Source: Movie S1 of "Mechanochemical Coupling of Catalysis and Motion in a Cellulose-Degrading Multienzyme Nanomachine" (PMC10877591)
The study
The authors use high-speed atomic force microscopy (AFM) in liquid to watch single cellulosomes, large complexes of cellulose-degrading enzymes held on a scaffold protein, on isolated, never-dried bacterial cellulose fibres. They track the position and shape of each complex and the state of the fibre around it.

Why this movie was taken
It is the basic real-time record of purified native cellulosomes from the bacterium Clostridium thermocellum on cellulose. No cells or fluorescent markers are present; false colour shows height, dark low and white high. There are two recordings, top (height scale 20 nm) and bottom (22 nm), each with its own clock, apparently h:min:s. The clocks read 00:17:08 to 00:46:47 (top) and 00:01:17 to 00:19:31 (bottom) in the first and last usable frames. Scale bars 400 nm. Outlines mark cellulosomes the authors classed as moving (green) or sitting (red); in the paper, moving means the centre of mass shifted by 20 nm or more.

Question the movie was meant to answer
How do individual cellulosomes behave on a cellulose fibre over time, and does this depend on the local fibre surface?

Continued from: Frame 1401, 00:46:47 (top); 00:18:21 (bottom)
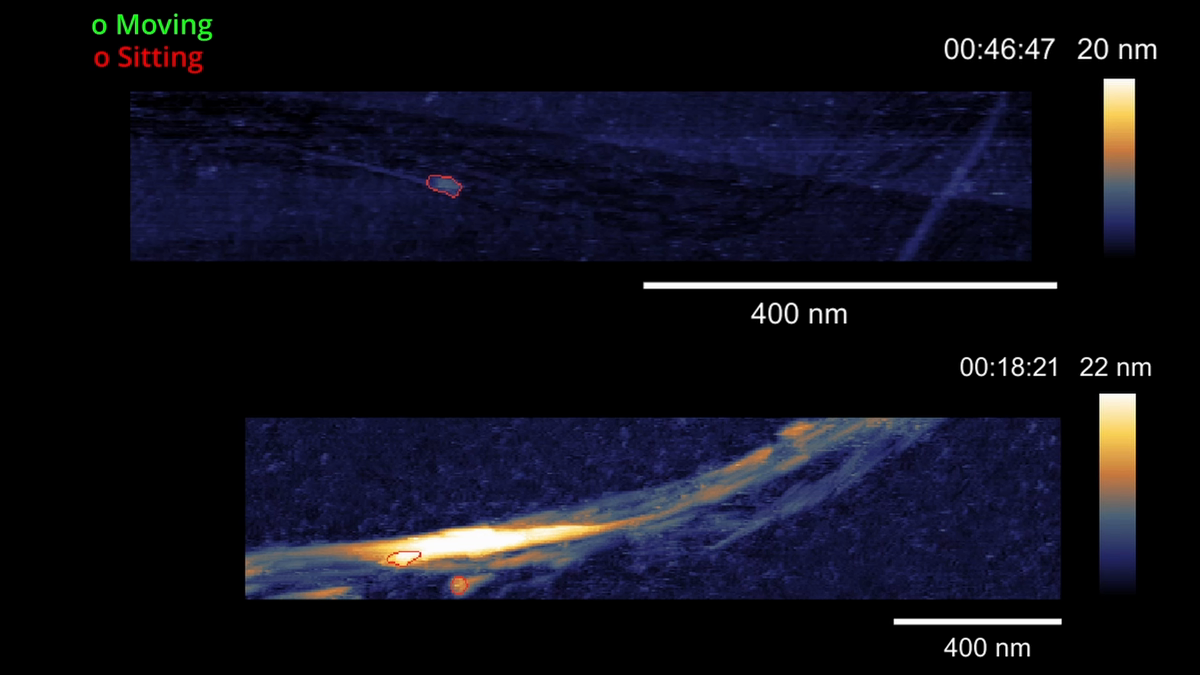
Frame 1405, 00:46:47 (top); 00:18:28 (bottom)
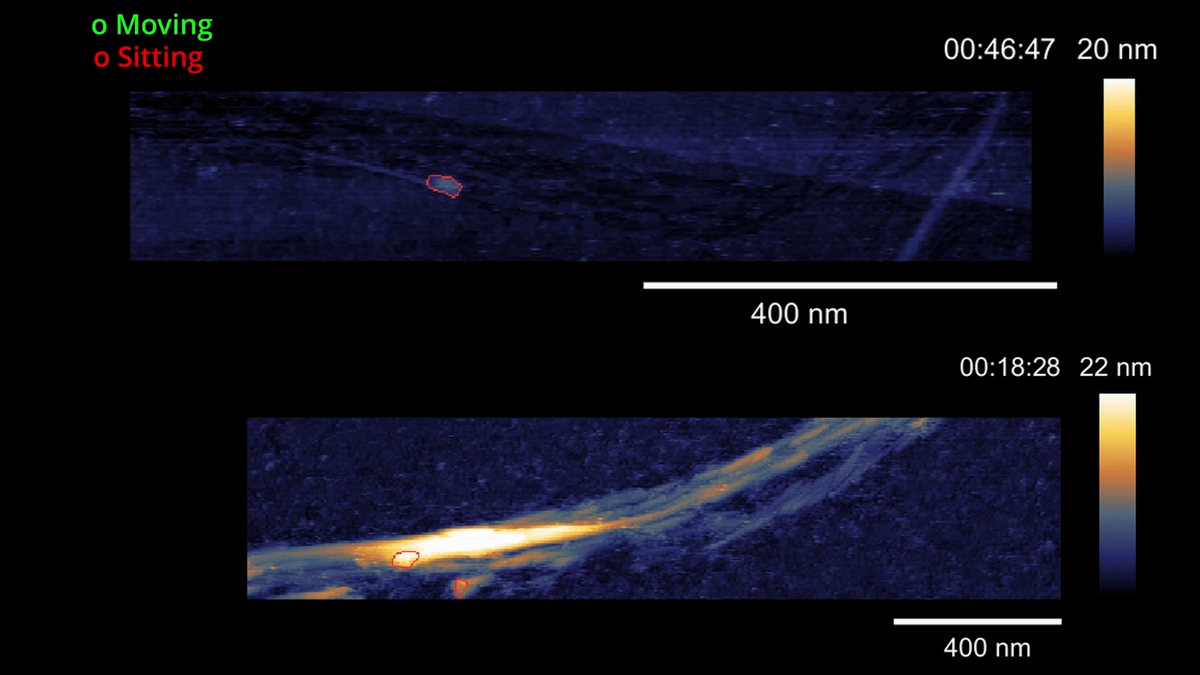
Both outlined cellulosomes on the lower fibre draw in within 7 s without leaving their sites. The one at the end of the thick core shortens from about 85 to 65 nm along the fibre and becomes slightly broader, with its centre shifting only a few nanometres. Its stretch at 18:21 was therefore brief and reversible, as expected if outlying enzymes let go and swing back while CBM3a or other enzymes keep their grip. The side-bundle complex narrows from about 45 to 30 nm and becomes lower, perhaps by flattening or losing a member or gathered cellulose; a poor trace by the tip is also possible.

On the outer main bundle, a raised knob at the margin is gone, leaving lower strands that still run through the site. It was unoutlined, so it could have been a departing complex or loosened cellulose that shifted or was swept off by the tip. The core shows no clear loss. The upper recording remains paused.

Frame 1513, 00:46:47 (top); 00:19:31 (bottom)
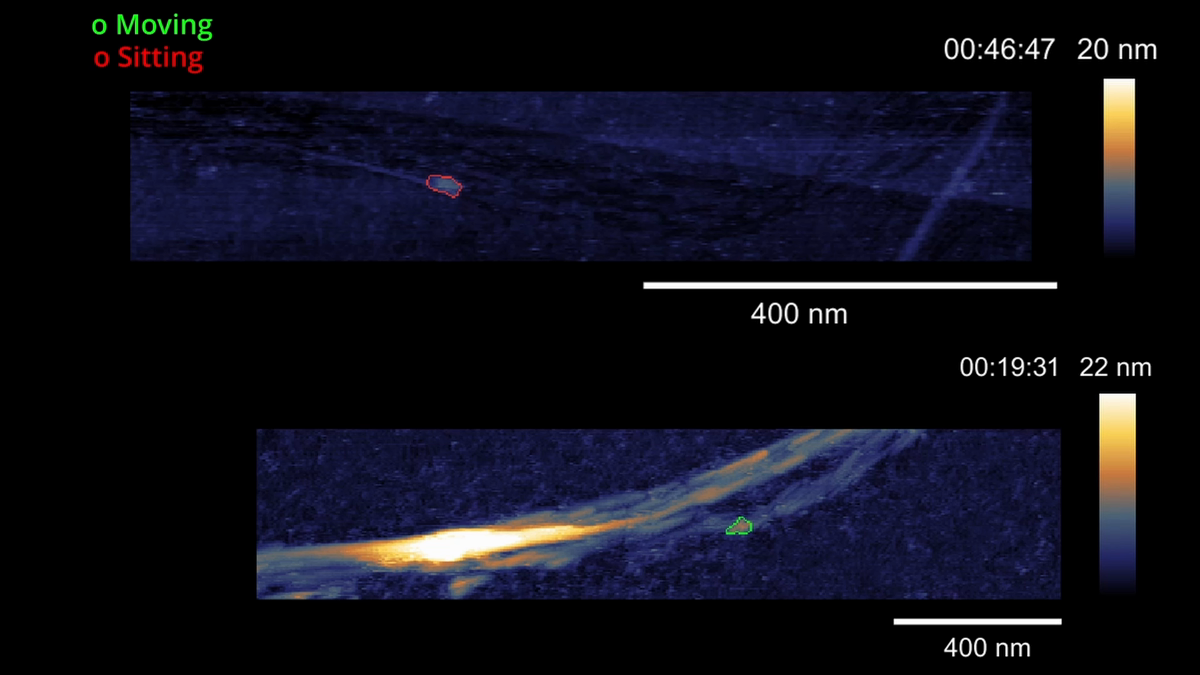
The loose outer strand on the lower fibre now loses its tail as a cellulosome moves in along it. At 18:49 a compact complex sits at the tip of the tail, which is still intact. By 18:56 it lies about 75 nm further in and the tail it crossed has vanished. That is roughly 10 nm per second, too fast for the 3–7 nm per second reported for a processive cellulase such as TrCel7A (PMC8390518) and for a whole strand. The complex probably slid or was dragged while gathering a loosened tail, or the tip swept the tail off.

It then holds the new strand end without travelling. Branched at first, it becomes elongated, then tall with a lobe along the strand by 19:10, then rounds up and flattens. Its centre stays within roughly 20 nm, so enzymes probably swap contacts around an anchored scaffold.

At the core's end, one sitting outline becomes two by 19:10, an elongated one by 19:24 and none by 19:31. A complex may have split or been joined by a second, then left or blended into tall cellulose. The core still reaches the 22 nm ceiling over as wide an area at 19:31 as at 18:28, so any loss from it remains hidden. The upper recording remains paused.

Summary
The cellulosome's flexible CipA scaffoldin carries many cellulases, while CBM3a anchors it to cellulose. From other work, endoglucanases open chains and exoglucanases strip them from their ends. On the upper fibre, complexes crept, stretched or stayed from 17:19, while one tall segment thinned gradually from about 11 to 6 nm between 18:53 and 22:55. Gaps appeared by 28:16 and only a remnant survived at 46:04, yet complexes still bound its end at 46:09–46:47.

On the thicker lower fibre, many sitting complexes came and went from 01:31 to 04:04 with almost no loss. One complex then advanced along the side bundle (04:39–06:17), whose tall outer segment was gone by 07:13. Thin tails and loose strands followed by 14:12. Another complex travelled unevenly over about 180 nm with a receding strand end (14:53–15:49), then stalled at the core. By 19:31 much of the looser cellulose was lost, but the core still reached the 22 nm ceiling, which hides loss above it. Hydrolysis probably drove these losses. The tip may have removed loosened pieces; in earlier work it moved fibrils only when active enzymes were present (PMC8576811).

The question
Partly answered. Individual cellulosomes reshape around a site, shift tens of nanometres, occasionally travel over 100 nm, leave within a minute, or hold a place for more than a minute (lower 01:31–03:15 and 07:13–08:43). Longer travel occurred on thin strands or strand ends (upper 28:37–29:13; lower 05:14–06:17 and 14:53–15:49), and one traveller stalled at the thick core (15:56–16:17). This suggests that local surface matters. However, sitting complexes also held strand ends (upper 46:21–46:47), and moving and sitting complexes lay side by side (lower 01:17; upper 19:48). Few cases, recording gaps, uncertain identities and poor detection on tall cellulose prevent a firm link, and individual cuts are not resolved.

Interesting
1. Strand ends vanished as complexes moved in from them. The lower traveller paused beside a sitting complex at 15:35, and one larger body, about 65 instead of 45 nm, lay ahead at 15:49; on the loose strand a complex moved about 75 nm and the tail disappeared within 7 s (18:49–18:56). The second is too fast for processive cutting, so complexes may merge with others and gather loosened cellulose. Travel with substrate loss is clear; the cause is not. Catalytically inactive complexes, varied tip force and labelled scaffoldin could separate digestion, tip peeling and recruitment.

2. Lobes extended and withdrew around nearly fixed bodies (upper 23:12–23:18 and 46:41–46:47), suggesting that enzymes search around an anchored scaffold. I am moderately confident, because soft complexes may be traced poorly. Shortened linkers or a scaffoldin lacking CBM3a should alter reach or anchoring.

3. Some visits left no resolvable damage (lower 11:17–11:38 and 15:56–16:34), so binding may often be unproductive; single TrCel7A molecules also mostly stay static on cellulose (PMC8390518). Brief residence is fairly clear, but unproductivity is uncertain because a few lost chains would be invisible, and one upper segment did lose about 1 nm around a short visit (29:20–30:31), though it was thinning already. Residence times of active and inactive complexes, compared at higher resolution, would test it.

